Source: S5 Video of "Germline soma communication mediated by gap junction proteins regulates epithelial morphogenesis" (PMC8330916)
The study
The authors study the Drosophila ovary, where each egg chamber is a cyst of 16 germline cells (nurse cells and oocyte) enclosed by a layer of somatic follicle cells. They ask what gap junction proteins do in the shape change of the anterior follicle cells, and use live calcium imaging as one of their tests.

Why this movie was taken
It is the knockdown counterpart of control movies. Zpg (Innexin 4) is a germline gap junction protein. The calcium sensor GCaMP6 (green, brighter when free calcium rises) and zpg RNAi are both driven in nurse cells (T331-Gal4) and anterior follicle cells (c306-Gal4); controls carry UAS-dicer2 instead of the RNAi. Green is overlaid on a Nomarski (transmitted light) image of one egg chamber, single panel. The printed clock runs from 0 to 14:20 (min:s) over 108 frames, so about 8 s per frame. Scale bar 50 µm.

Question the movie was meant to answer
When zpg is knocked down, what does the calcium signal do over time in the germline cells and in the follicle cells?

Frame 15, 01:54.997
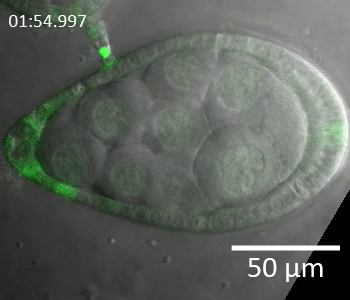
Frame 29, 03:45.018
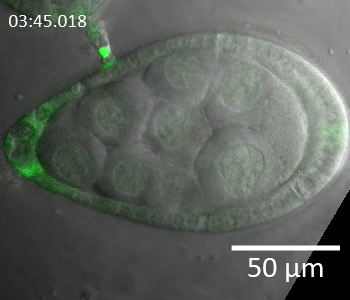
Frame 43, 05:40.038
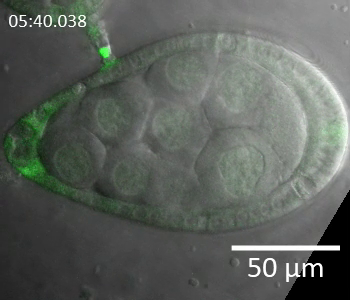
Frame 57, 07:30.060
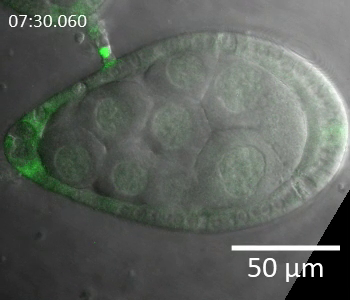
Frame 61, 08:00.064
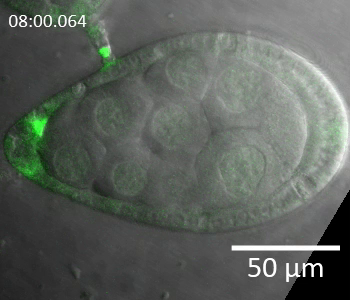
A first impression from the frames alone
One follicle cell fires twice with very different calcium pulse lengths. Frames: this cell brightens at about 1:40, after the cell in front, and loses most of its signal between 2:25 and 2:35. It fires again at 9:30 without that neighbour, stays near peak until about 10:10 and fades past 12:35. Sensor level and cell identity are roughly constant, so release duration or clearance must differ. Inference: the neighbour-associated pulse may be shut off sharply, whereas the lone pulse may come from a stronger local stimulus or from falling pump capacity or declining health in culture.

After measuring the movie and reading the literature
Same follicle cell, one short and one long pulse
In a fly egg chamber with the gap junction gene zpg knocked down, one follicle cell gave two calcium pulses, the first about 54 s long with an abrupt end and the second about 160 s long with a slow fade, and one cell in a control movie also gave a short and then a long pulse.

What cannot be settled comes first. The cause of the different pulse lengths is untested: these movies have no drug, membrane label, z-stack or pump manipulation, and the knockdown has one cell with two pulses. A check on the controls also weakened part of my first reading.

The observation holds. The second follicle cell behind the tip corner fires twice, about eight minutes apart. In the first event the cell in front begins to rise by 1:30 and this cell by 1:40. It sits on a plateau, then loses 62% of its peak between 2:25 and 2:35; half-height duration is 54 s. In the second event it rises in one step at 9:30 with that neighbour flat, holds to about 10:45 and fades over some two and a half minutes; half-height duration is 160 s. The second peak is 30% lower, the area twice as large. Outlines match to about a pixel, nothing is clipped, drift is negligible and keyframes miss the edges.

Is this special to the knockdown? In control movie S2 one stretched cell gives 17 s and then 86 s, with matching outlines. So 2 of 2 firmly matched cells show unequal pulses, one per genotype. Two further control events do not count: a third S2 pulse is contaminated by nurse-cell light, and the S3 pair (72, 19 s) lies beside a clipped nurse cell.

Is it the neighbour? The one led pulse is short. Of three lone-looking pulses two are long, but one S2 pulse lasts 23 s and falls 75% in one frame. The leading neighbour kept a raised pedestal to about 4 min. Is it time in culture? Both firm pairs run short then long, and late offsets in this chamber are slow, so this rival is stronger than I first said. Against it, baseline does not rise and that abrupt S2 pulse came late (about 7:15).

The paper reports group means of about 38 s and 233 s (Fig 8D) and shows pulse 1 of this cell lit at 150 s (Fig 8C4), but no within-cell comparison. Its text values of 7.66 and 46.63 'sec' look like frame counts (inference). Thin-to-broad change within one cell's recording is published for HEK293 cells lacking STIM1/2, and follicle flux needs PLC.

I read this as ordinary variability, about 60%, with culture time about 20%. What is left as new is one within-cell pair. A test would follow many chambers at 1 s, sorting pulses by neighbour and by time.

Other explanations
1. Time in culture: falling clearance or health. About 20%, raised. For: early-short, late-long in 2 of 2 firm pairs; slow offsets late in this chamber (89 s target and 154 s upper corner, against 26 s for the pulse 1 tail); a stalk cell switches on about 11:10 and does not recover; late texture change in the cell. Against: target baseline does not rise (27 to 24); a late S2 cell (about 7:15) still falls 75% in one frame; S3 order is reversed, but weak.
2. Neighbour-led pulses are cut short, lone ones run on (first reader). About 10%. For: led pulse 1 is short (1 of 1); 2 of 3 lone-looking pulses are long (target pulse 2, S2 86 s). Against: 1 of 3 is short (S2 cell by the stalk, 23 s, surroundings flat beforehand); the leading neighbour kept a pedestal to about 4 min. The upper-corner pulse, called lone in my first draft, is not clearly so: tip tissue rises at the same time.
3. Stronger stimulus for pulse 2. About 5%. Against: peak 30% lower. For: area twice as large.
4. Two overlapping cells, focus or codec. About 5%. Against: outline match, sub-ROIs, no clipping, edges off keyframes. No membrane label, so not excluded.

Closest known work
Nearest: PMC8330916 (source, opened): longer, weaker follicle pulses with zpg RNAi as a group mean. Left as new: the within-cell pair, which is not reported there.
PMC12341962 (opened, passages): HEK293 STIM1/2 knockout cells go from thin to broad spikes within a single time series, modelled by calcium feedback on IP3 production and degradation. Same behaviour; differs in cell type, agonist and genotype.
PMC5256874 (opened, passages): follicle waves start in 1-2 cells, spread via Inx2, need PLC, with per-cell intensity plots. Within-cell duration change not found in the passages read; its figures and videos were not viewed.
PMC8601605 (opened, passages): wing disc model, pulse width depends on PLC rate and IP3 receptor timing.
PMC5317010 (opened, passages): disc waves with 'trailing edge fluctuations'.
PMC2631599 (search entry only): ovary innexin localisation.

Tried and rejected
Drift, repeated frames, clipping, keyframes and ROI choice: none accounts for the main pair. Withdrawn from my first draft after a check: the S2 'short-long-short' argument against culture decline (third pulse contaminated by nurse light); S3 as firm support (clipped nurse cell); the upper-corner pulse as a lone pulse. Follicle pulse copying nurse pulse length in S3 (72 v 70 s, but 19 v 42 s): not used, nurse signal clipped, and an earlier nurse pulse gave no follicle response. One script failed on a wrong array axis, redone.

